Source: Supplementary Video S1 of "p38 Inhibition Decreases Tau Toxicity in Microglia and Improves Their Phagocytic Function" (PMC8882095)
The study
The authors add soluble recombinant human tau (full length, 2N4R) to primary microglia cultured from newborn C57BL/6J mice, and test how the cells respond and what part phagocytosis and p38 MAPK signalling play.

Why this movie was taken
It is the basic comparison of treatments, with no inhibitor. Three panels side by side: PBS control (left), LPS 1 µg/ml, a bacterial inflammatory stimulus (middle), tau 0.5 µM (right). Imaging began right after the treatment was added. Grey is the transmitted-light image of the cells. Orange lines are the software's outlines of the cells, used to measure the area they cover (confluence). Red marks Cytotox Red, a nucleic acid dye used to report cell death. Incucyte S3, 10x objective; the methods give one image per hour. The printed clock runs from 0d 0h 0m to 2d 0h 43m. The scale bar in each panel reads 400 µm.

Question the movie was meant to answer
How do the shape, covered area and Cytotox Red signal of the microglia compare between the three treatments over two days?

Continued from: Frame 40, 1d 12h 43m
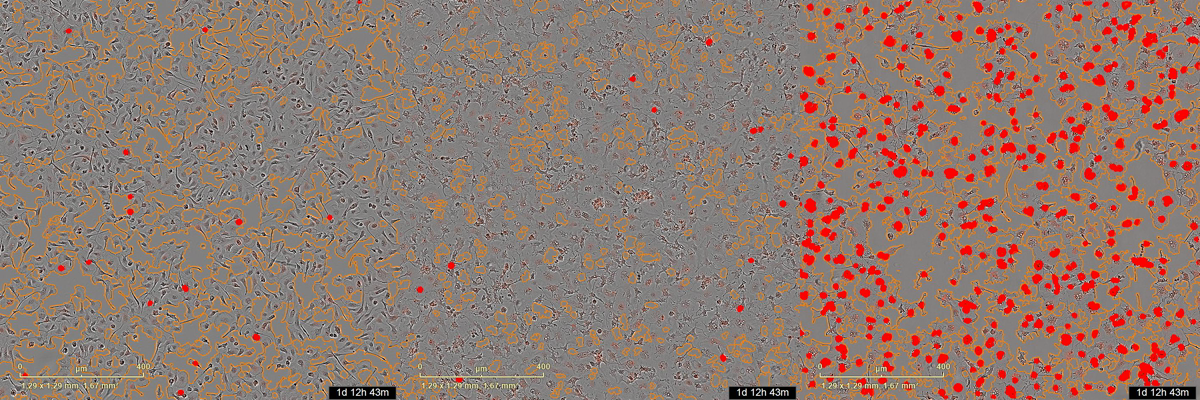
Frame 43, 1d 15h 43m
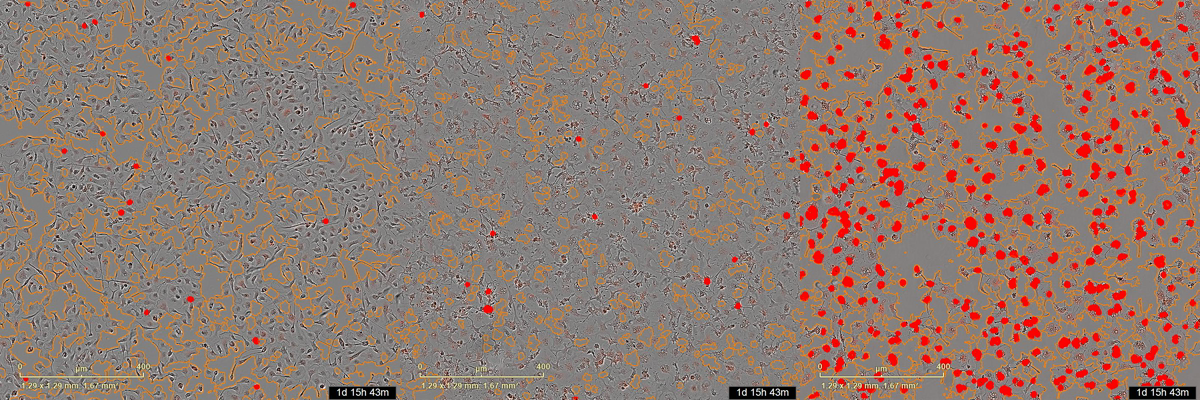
Surviving tau-treated microglia still shift cover from place to place, but on balance they keep losing it: bare ground creeps from about 25% to 27%. Around the remodelling area, neighbouring gaps first join as cells along the margin draw back. In the second hour, branched cells send long, narrow processes across the upper arm of the gap, and beside it a grainy, flattened sheet broadens, recovering a little ground; by the third hour that gain is lost again, and the main bare tract stays open. These survivors can evidently still extend and adhere, but are probably too sparse to close it.

Compact Cytotox Red spots stay similarly high, so no new wave of membrane failure appears. One chain of dead cells closes on a large neighbouring clump until they almost touch, while nearby chains loosen, again consistent with local pulling on loosely attached corpses.

In the LPS well, dead-cell spots partly recover from their low, which weakens lasting clearance as the explanation for that fall; scattered deaths or detection could contribute. LPS cells stay spread. PBS cells continue to fill their gaps, with little change in spots.

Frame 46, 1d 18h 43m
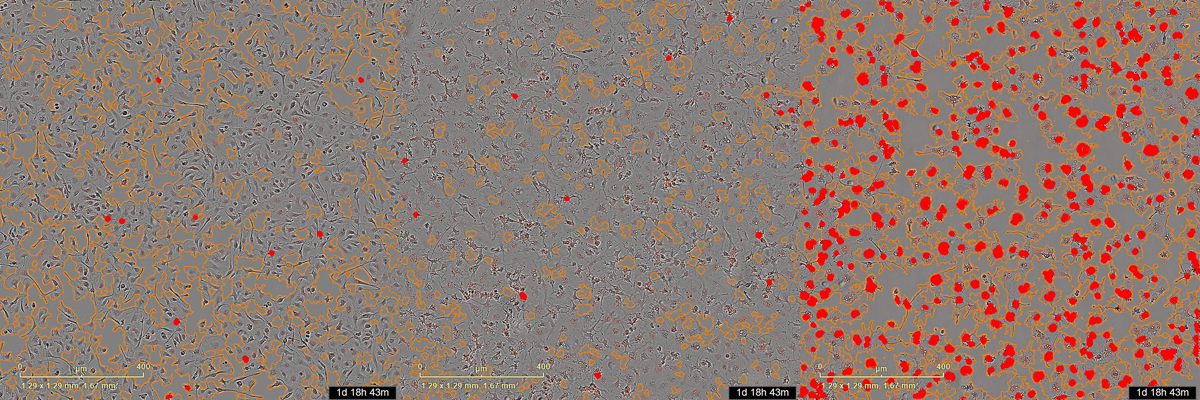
Surviving tau-treated microglia still probe the bare tract, but each advance is small and reversible, and across the field retraction and re-spreading nearly balance over these three hours. Relative to matched corpses, a branched cell from the tract's upper margin moves inward over the first two hours and extends a long, curved process. In the final hour, after allowing for a field shift of roughly 125 µm, that process is gone and a cell probably the same one sits slightly back, with a broader, fan-shaped sheet. Such switching between thin process and sheet fits live actin remodelling, with too few neighbours to hold the ground. Another cell keeps its long processes beside the tract, which remains open.

Two nearly isolated corpses in the tract shift by tens of micrometres while larger landmark corpses keep their spacing, again fitting local pulling on weakly attached bodies. Total Cytotox Red spots stay similarly high, so membrane failure shows no second wave.

LPS-treated cells remain widely spread, and PBS cells leave only about a tenth of their ground bare. Dead-cell spots do not rise in either, so the LPS rebound was not the start of delayed killing.

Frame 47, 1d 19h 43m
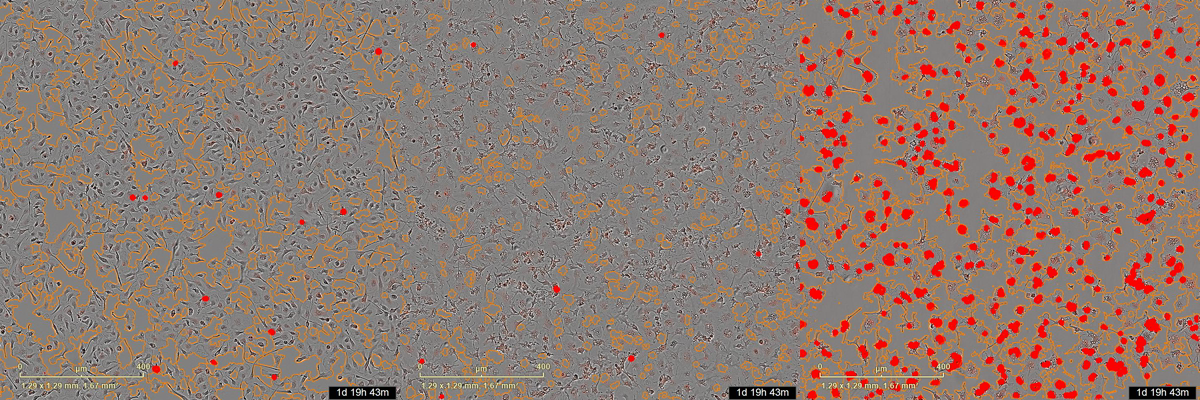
Surviving tau-treated microglia give up part of their recent advance, and the whole culture loses ground: on substrate seen in both frames, bare area rises from about 28% to 31% in one hour, among the largest hourly losses so far. After allowing for a field shift of about 180 µm, the elongated cell reaching into the bare tract has drawn its tip back by roughly 45 µm, and its grainy body no longer lies along the remaining thin process. Farther inside the layer, a flattened sheet beneath two corpses shrinks and leaves new bare ground, while a grainy survivor nearby raises a long, branched process. Actin-driven extension and retraction thus continue together without net closure.

One dense clump of corpses separates into single spots as its neighbourhood rearranges, again fitting local pulling. A few Cytotox Red spots have no clear match and could be displaced corpses or new deaths, but the total on shared ground hardly changes, so this loss of cover is not a new wave of membrane failure.

PBS corpses mostly persist and can be matched. The few LPS spots fall by about a third, partly because corpses near one edge leave the shifted field.

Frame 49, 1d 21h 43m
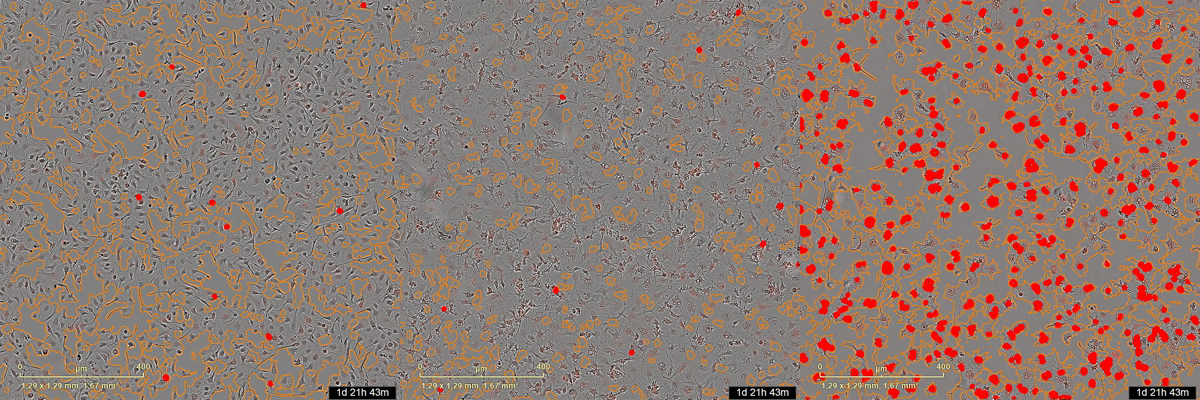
Tau-treated survivors are regaining a little ground locally while corpses are shifted about among them. The field barely moves, so matches are more secure. Over the first hour the gap between two dense corpses low in the layer stays open; by the second, a flattened sheet carrying several dead cells spans much of it. Nearby, a survivor swaps its long upright process for a broad sheet with central grainy signal, and a branched cell now reaches into the main bare tract, which remains open. Across the field the gain is slight: bare ground first rises to about 30%, then falls by one percentage point.

Several spots above merge into one large clump, while a chain lower down forms and then separates, again fitting traction from living cells. One star-shaped cell now has a compact Cytotox Red spot at its hub; death or contact with a corpse are both possible. Total spots stay similarly high, slightly fewer as some merge.

LPS spots hardly change, and neither do PBS spots. LPS-treated cells remain spread, and PBS cells cover about nine tenths of their ground.

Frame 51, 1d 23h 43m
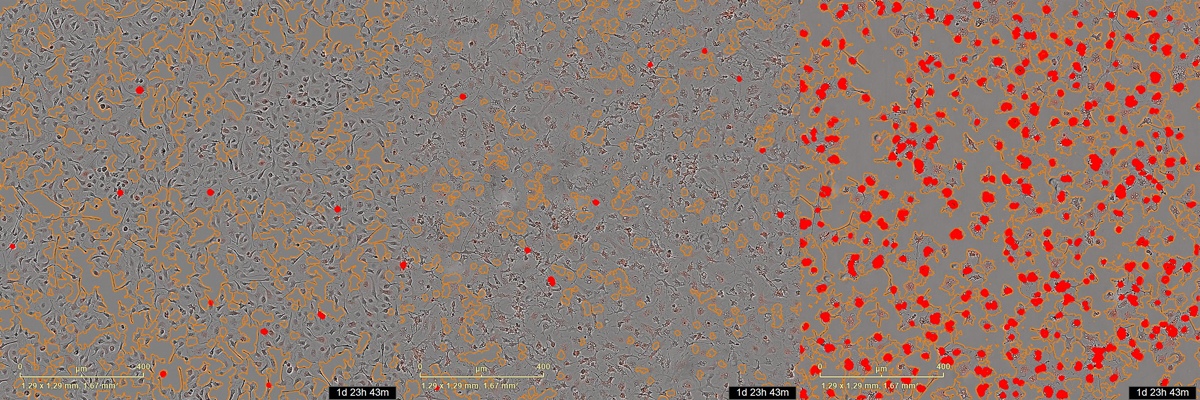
Surviving tau-treated microglia keep trading extension for retraction, and retraction wins: bare ground rises from about 29% to 32% over these two hours, and the tract stays open two days into exposure. Over the first hour, the branched survivor that had reached into the tract draws in its long process. By the second, a cell that is probably the same one lies there as a compact, elongated body without contact with its neighbours. Nearby, a grainy cell broadens into a sheet against a group of corpses, so adhesion and actin-driven spreading still work locally.

Corpses remain movable. The large merged clump splits, while a loose pair condenses into one dense clump with bare ground around it. A chain lower down forms and is then lost, as an upright clump appears roughly 150 µm away; survivors may have hauled it there, but identity is uncertain. Total Cytotox Red spots stay similarly high, without a second wave of membrane failure.

LPS-treated cells remain spread, PBS cells keep their near-continuous network, and dead cells hardly change in either.

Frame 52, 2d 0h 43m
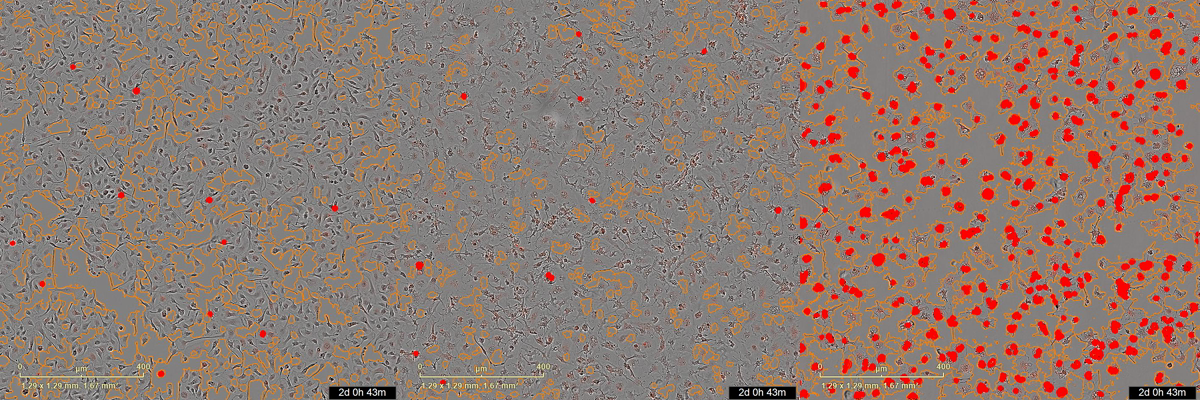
Surviving tau-treated microglia end the movie still remodelling, with no net change of cover in this last hour. In the area around the bare tract, a sheet that joined a star-shaped grainy survivor to several corpses withdraws, leaving that cell isolated on short processes. Nearby, three corpses on narrow, branched cells come to lie on one continuous flattened sheet. Retraction and spreading thus coexist without closure. A crowded group of corpses loosens around a central grainy cell, while two others seem to fuse into one elongated clump, again fitting pulling by survivors. One grainy cell gains a compact Cytotox Red spot, from death or a displaced corpse, but the total stays similarly high.

PBS and LPS wells each exchange a few spots without a net rise. PBS cells, many rounded at the start, are now mostly flattened or spindle-shaped in a near-continuous network, with bare ground down from about 28% to 9%; LPS cells cover almost everything. With tau, bare ground has gone from about 14% down to 2 to 3% and back up to 32%. Over two days, then, tau first goes with rapid spreading, then asynchronous death and lasting loss of cover, whereas LPS causes lasting spreading and PBS cells spread slowly, both without mass death. This sequence shows that the two responses can be separated, but the mechanism linking them, including any role for p38, remains untested here.

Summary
Microglia set their spread area by balancing adhesion and actin-driven protrusion against contraction; Cytotox Red marks nuclei once the plasma membrane leaks. Tau-treated cells flatten from the first 43 minutes; bare ground falls from about 14% to 5% by 1 h 43 min, too fast for proliferation. LPS-treated cells begin as early from a barer well (about 32% to 7% by 4 h 43 min) and stay spread. PBS cells spread slowly throughout, from about 28% to 9% bare, ending mostly flattened or spindle-shaped. Faint grainy signal builds up in intact cells of all three wells to about 7 to 12 h, then fades. With tau, compact spots stay near ten until about 7 h, then reach about 60 by 9 h 43 min, 200 by 18 h 43 min and 290 by 22 h 43 min, scattered among intact neighbours. Their number then plateaus as corpses clump. From about 17 h the layer opens; survivors exchange ground every hour but lose slightly more than they regain, and bare ground reaches 32% by two days. LPS and PBS show no surge in death. Receptor signalling to actin probably drives the spreading; the cause of death is not shown.

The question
The movie answers clearly in kind, partly in degree. Tau goes with fast flattening, then mass Cytotox Red entry and loss of cover; LPS causes lasting spreading without mass death; PBS cells gain cover slowly without mass death. The frames to 4 h 43 min show the early spreading, the 22 h 43 min frame the contrast in death, and 1d 15h 43m and 2d 0h 43m the open tracts. Tau wells of the study's other movies also start with few spots and a haze, so tau may hide early corpses; their death still rises from about 7 to 9 h. In one of them tau cells die without first covering the dish, so death does not require the spreading seen here. One field per treatment is shown, the tau field starts more crowded, fields jump (by up to about 430 µm), and corpses clump. Phagocytosis and p38 are not tested here; in companion movies, blocking either leaves roughly a quarter as many dead-cell spots with tau after a day.

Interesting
1. Intact cells of all three wells, PBS included, gain grainy Cytotox Red signal. It may be engulfed dye-bound debris or slow dye entry into living cells; fairly sure it is neither lysis nor specific to tau, unsure of its contents. Test with labelled tau, LAMP1 or pH-sensitive markers, uptake inhibitors and a dye-plus-tau control without cells.

2. Spreading precedes mass death by hours with tau, yet LPS-induced spreading is not followed by it. Spreading alone is therefore insufficient to kill; fairly sure. Endotoxin contamination alone is an unlikely cause of death, given LPS at 1 µg/ml. Test with tau washout at different times, heat-treated or immunodepleted tau, and caspase or necroptosis inhibitors.

3. Tau-treated corpses persist and shift locally beside motile survivors. Clearance may be saturated or impaired, and survivors may pull corpses; low confidence in choosing, since some PBS corpses also persist. Add equal numbers of labelled dead cells to each treatment and track engulfment at higher magnification.

